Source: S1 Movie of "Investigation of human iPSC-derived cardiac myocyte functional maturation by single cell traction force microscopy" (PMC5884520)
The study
The authors place single cardiac myocytes derived from human induced pluripotent stem cells (line DF 19-9-11T) on soft polyacrylamide gels patterned with laminin rectangles (2000 µm², 7:1), and use traction force microscopy to test how time in culture, gel stiffness and calcium in the medium affect force.

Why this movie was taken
It is an example of the raw bead images behind the force measurements. The gel contains 0.2 µm red fluorescent beads, shown here in grey; they mark the gel, not the cell, which is not labelled in this channel. Cells were paced at 0.5 Hz by field stimulation at 37°C and imaged with a 40x objective at 3.5 frames per second. Single panel, 4 frames, no clock or scale bar; playback timing is not stated. Image stacks were oriented vertically and cropped to 64.4 by 128.8 µm for analysis; this view probably matches that crop. The cell's age and the gel stiffness are not given for this movie.

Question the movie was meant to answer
Do the beads in the gel move when a single cell is paced, and if so, where and in which direction?

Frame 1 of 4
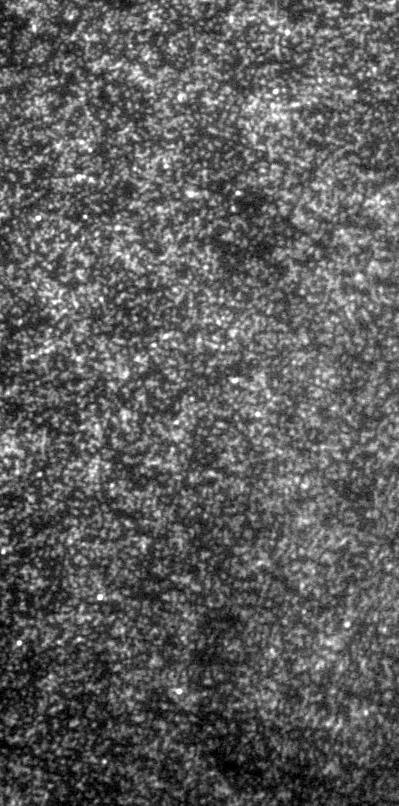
A single iPSC-derived cardiac myocyte, unseen in this channel, should be lying on a laminin rectangle that at 2000 µm² and 7:1 is about 118 by 17 µm, so the pattern would span most of this view's long axis, though the cell need not fill it. In cardiac myocytes generally, each field pulse depolarises the membrane, calcium enters through L-type channels and triggers further release from the sarcoplasmic reticulum, and calcium bound to troponin lets myosin pull on actin. The elongated pattern tends to align myofibrils lengthwise, and integrin adhesions to laminin pass their pull to the gel. Gel near the two cell ends should therefore be drawn inward toward the cell's middle, then spring back as calcium is cleared and the sarcomeres relax.

The beads report that strain. Here they form a dense, nearly continuous speckle, with enough isolated bright beads to serve as landmarks. Patchy dark areas near the midline could be sparse beads or gel slightly out of focus; they do not outline the cell. One frame cannot show whether the myocyte is resting or contracting, since force appears only as displacement between frames. At 0.5 Hz and 3.5 frames per second, one pacing cycle spans about seven camera frames, so a four-frame movie cannot show a whole cycle at the camera rate, and nothing says these frames are consecutive.

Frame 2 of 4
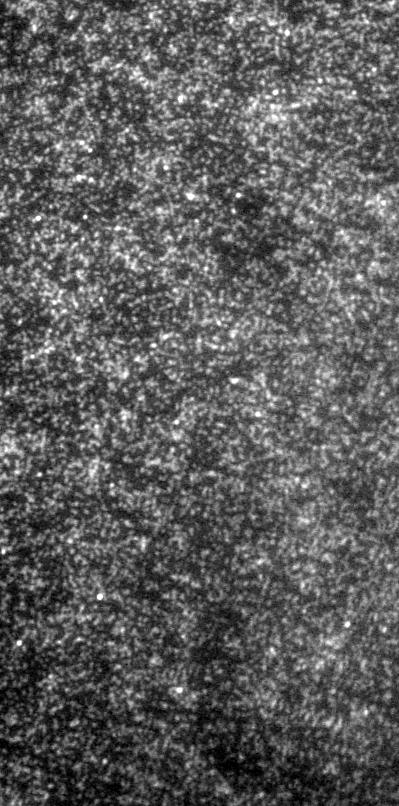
The myocyte has pulled harder on the gel, drawing beads along its presumed long axis inward from both ends. The gel moves most at one end, by about 1.1 µm toward the cell's middle, and by about 0.9 µm in the opposite direction at the other, scaled to the probable crop. The two peaks lie about 78 µm apart, so these sites approach each other by about 2 µm, or 2.5% of the distance between them. Gel at mid-cell and at the sides of the view stays almost still, so stage drift is an unlikely cause.

This is the pattern expected when sarcomeres shorten along the cell and adhesions near its ends pass the load to the laminin-coated gel, with the opposing pulls cancelling in the middle. Frame 1 was therefore the more relaxed state, though not necessarily full rest. Each pull is concentrated in a strip only about 7 µm wide, and it fades both toward mid-cell and toward the pattern tip. At the end that moves more, it halves within about 3 µm going outward but takes about 10 µm going inward, so the strongest adhesions probably lie well inside the pattern tip, perhaps close to where the cell itself ends. Whether this is peak contraction is still unknown.

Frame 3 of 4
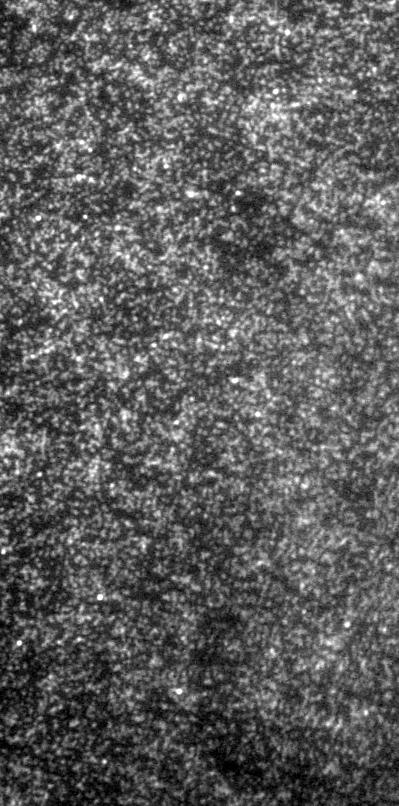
The gel is back in the relaxed state: everything drawn inward at the two ends again lies where it did in frame 1, an outward change of about 1.1 µm at one end and 0.9 µm at the other. In cardiac myocytes, SERCA and the sodium-calcium exchanger lower cytosolic calcium, troponin shuts off cross-bridge cycling, and stored elastic strain re-lengthens the cell and lets the gel recoil; that is the process expected to separate the two states.

This frame cannot test that process, however. It is identical to frame 1 down to the camera noise, which would differ between two separate exposures, so it is the same relaxed image shown again. The exact return is therefore no evidence that the gel is fully elastic, that adhesions held through a beat, or that the cell relaxed completely. The frames so far hold one relaxed and one contracted state, and even which was recorded first is not shown. Any steady resting tension would also remain invisible without a cell-free reference.

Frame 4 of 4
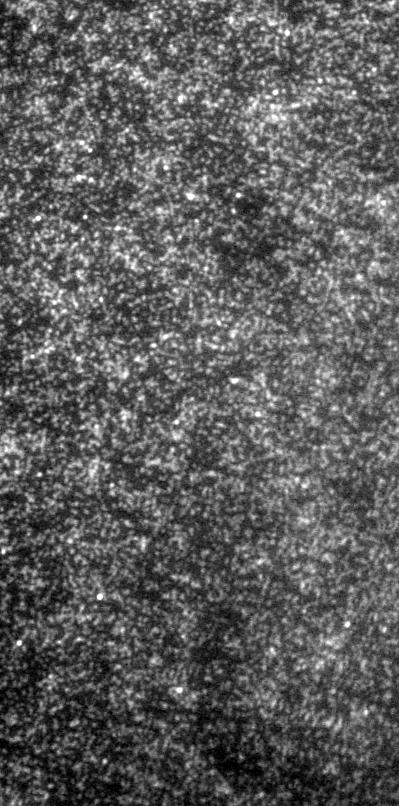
The contracted state returns, with the gel again drawn inward from both ends by about 1.1 and 0.9 µm while mid-cell gel stays still. No second contraction is recorded: this frame is identical to frame 2, noise included, just as frame 3 was to frame 1. The matching place, direction and size therefore say nothing about whether the same adhesions carry the load from beat to beat, or whether calcium rose again and restarted myosin's pull.

The movie is an alternation between one relaxed and one contracted image of the gel. What it shows about the myocyte is the difference between them: its pull displaces gel along its presumed long axis, from both ends toward its middle. Beat rate, contraction and relaxation speed, beat-to-beat variation and capture by the pacing pulses cannot be judged from it.

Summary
A paced cardiac myocyte turns each action potential into a calcium rise, myosin-driven sarcomere shortening and a pull through laminin adhesions; as calcium falls, elastic gel and cell re-lengthen. The cell is unseen here, so bead displacement reports its work. In frame 1 it is the more relaxed. In frame 2 it has drawn gel inward from both ends, by about 1.1 µm at one and 0.9 µm at the other if the assumed crop is right, while mid-cell gel hardly moves. The two most displaced sites, about 78 µm apart, approach each other by about 2 µm, or 2.5%.

Frame 3 is identical to frame 1, and frame 4 to frame 2, camera noise included. The movie alternates one relaxed and one contracted image, so a second beat and complete elastic recovery are not shown. Without a clock, only the order of display is known; the order in which the two states were recorded, beat duration and rate cannot be derived.

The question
Partly answered. Beads do move between the two states. The movement lies along the cell's presumed long axis, peaking about a sixth of the view's length from one end and just under a quarter from the other. Both groups move toward mid-cell, while mid-cell gel and gel at the sides of the view barely shift. Opposed displacements argue against stage drift and fit a contracting cell pulling at both ends. The movie does not show that each pacing pulse triggers a beat, because there is no pulse marker, reliable time base or second independent beat. Nor does it give force, which also needs gel stiffness.

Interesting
1. Peak displacement lies well inside the presumed pattern tips, by roughly 16 and 24 µm if the pattern is centred in the view. The cell may not fill its laminin rectangle, or its strongest adhesions and myofibril ends may sit inboard. In other work, spread area varied considerably among iPSC-derived myocytes on 7:1 patterns (PMC11208611). High confidence in the displacement, low in the cause. Test: overlay brightfield, laminin, vinculin and α-actinin images on the displacement map.

2. Each pull is confined to a strip about 7 µm wide, much narrower than the 17 µm pattern. The cell may be slender, or a central bundle of myofibrils may load only the adhesions near its axis. Moderate confidence in the width, low in the cause. Test: image myofibrils and adhesions across the pattern's width and reconstruct traction at the same resolution.

3. One end displaces gel about 0.2 µm more. Total forces must nearly balance, so this could reflect a smaller, more concentrated adhesion area at that end, or locally softer gel. Moderate confidence in the difference, low in the cause, since only two states are available. Test: tracking over many beats, traction reconstruction and adhesion imaging.

